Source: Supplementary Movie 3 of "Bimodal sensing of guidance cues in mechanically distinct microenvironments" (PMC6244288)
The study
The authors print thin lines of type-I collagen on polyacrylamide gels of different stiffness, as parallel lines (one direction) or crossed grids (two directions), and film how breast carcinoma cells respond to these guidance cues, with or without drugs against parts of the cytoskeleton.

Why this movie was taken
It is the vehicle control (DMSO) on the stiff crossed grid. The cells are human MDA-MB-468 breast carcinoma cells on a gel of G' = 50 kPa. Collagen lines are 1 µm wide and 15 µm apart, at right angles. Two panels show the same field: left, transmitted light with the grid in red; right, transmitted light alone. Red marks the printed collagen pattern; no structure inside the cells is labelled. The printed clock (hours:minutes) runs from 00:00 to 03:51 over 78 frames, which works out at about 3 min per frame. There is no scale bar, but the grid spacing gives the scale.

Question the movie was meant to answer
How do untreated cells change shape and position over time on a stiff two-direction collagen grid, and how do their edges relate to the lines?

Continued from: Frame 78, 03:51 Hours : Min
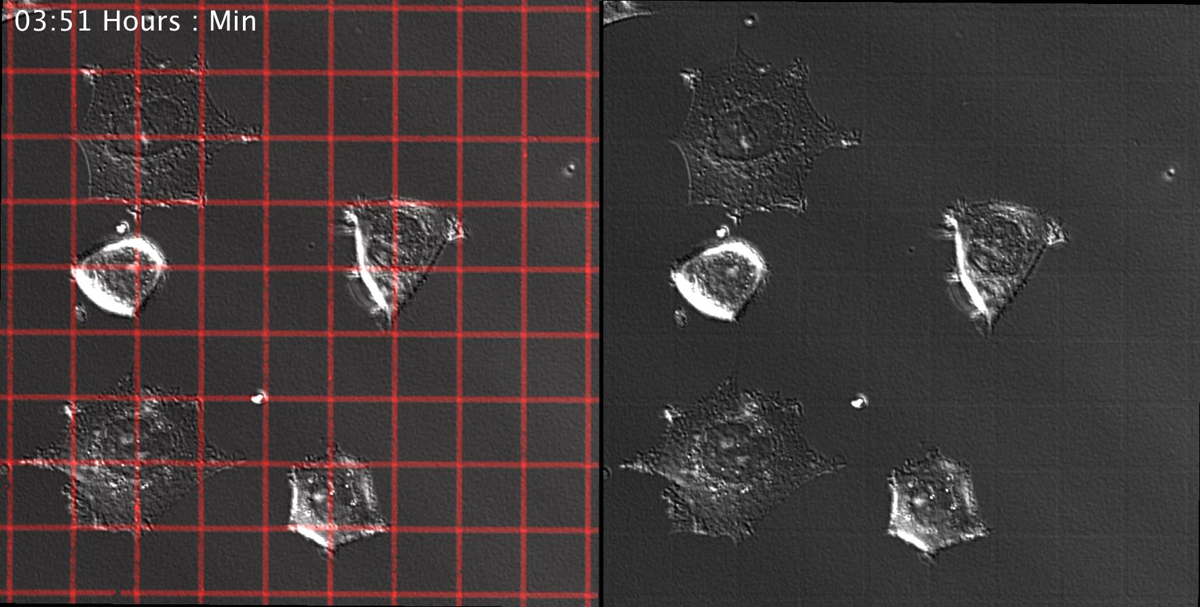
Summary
MDA-MB-468 cells grip this surface through collagen contacts. Actin-driven protrusions probably extend those contacts along the lines, and myosin-based contraction probably tightens edges between them; neither protein is labelled. At 00:00 most cells are round, about 15 µm across. The uppermost cell sends arms along all four lines of its crossing by 00:24 and flattens by 00:39-00:48. The lower left cell repeats this about 15 minutes later at first, its arm ends branching along crossing lines by 01:00 and its body flattening by 01:15. Both become stars spanning roughly 40-50 µm, with straight or concave edges over bare gel. From then to 03:51 they exchange corners and arms while still spreading: the uppermost cell's area rises by nearly half, the lower left cell's by about a quarter. The lower left cell repeatedly fills and reopens squares between its arms. The formerly angular cell passes through polygon, single-line spindle (about 02:36-02:45) and finally wedge. The lower right cell slowly becomes polygonal and nearly doubles its area. The middle-left cell gains two corners on collagen from about 01:27 but stays steep-sided. Suspended clusters drift through until about 01:36 without anchoring.

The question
Untreated cells change from round to star-shaped or polygonal, at different rates, and their body centres shift by no more than about 6 µm, well under one grid spacing. Long arms follow collagen, and lasting corners lie on lines or near crossings, while edges between them bridge bare squares, straight or curved inward. Compare 00:00, 00:48, 01:15 and 03:51. Shapes stay dynamic: corners appear, withdraw and return, and most spread cells use both directions. The movie answers the question clearly for shape and edge position in the two best-spread cells, but only partly for the population: five cells are followed, and two spread little or late. Alone, it cannot attribute this to stiffness, grid geometry or the cytoskeleton. The companion movies help: on stiff parallel lines two vehicle-treated cells form spindles along single lines, and on this grid a blebbistatin-treated cell makes long branched arms and travels about five grid spacings in an hour. Its edges still curve deeply inward, so curved edges alone do not prove strong myosin pull.

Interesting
First, the middle-left and uppermost cells both start over crossings, yet only the uppermost spreads fully. Integrin level, cell-cycle stage or viability might set the delay. The difference is clear, its cause unknown; a cell on stiff parallel lines also stays round for two hours, so the grid is not required. Integrin staining, a cell-cycle reporter and a viability dye, across many cells, could separate these.

Second, arms withdraw and regrow along the same lines, as in the uppermost cell's right arm (01:36-01:45), and the lower left cell loses and regains its straight left side (02:09-02:57). Remaining threads or adhesions might preserve a path, or collagen might simply offer the only route. The repetition is fairly certain, memory speculative. Paxillin and membrane imaging, with regrowth compared on used and unused lines, would test it.

Third, the formerly angular cell aligns with one line around 02:36, then returns to two directions from about 02:48. Opposing pulls may be nearly balanced, so losing a few contacts could switch its shape. This is one cell, so confidence is low; traction-force imaging with laser release of single contacts could test it.

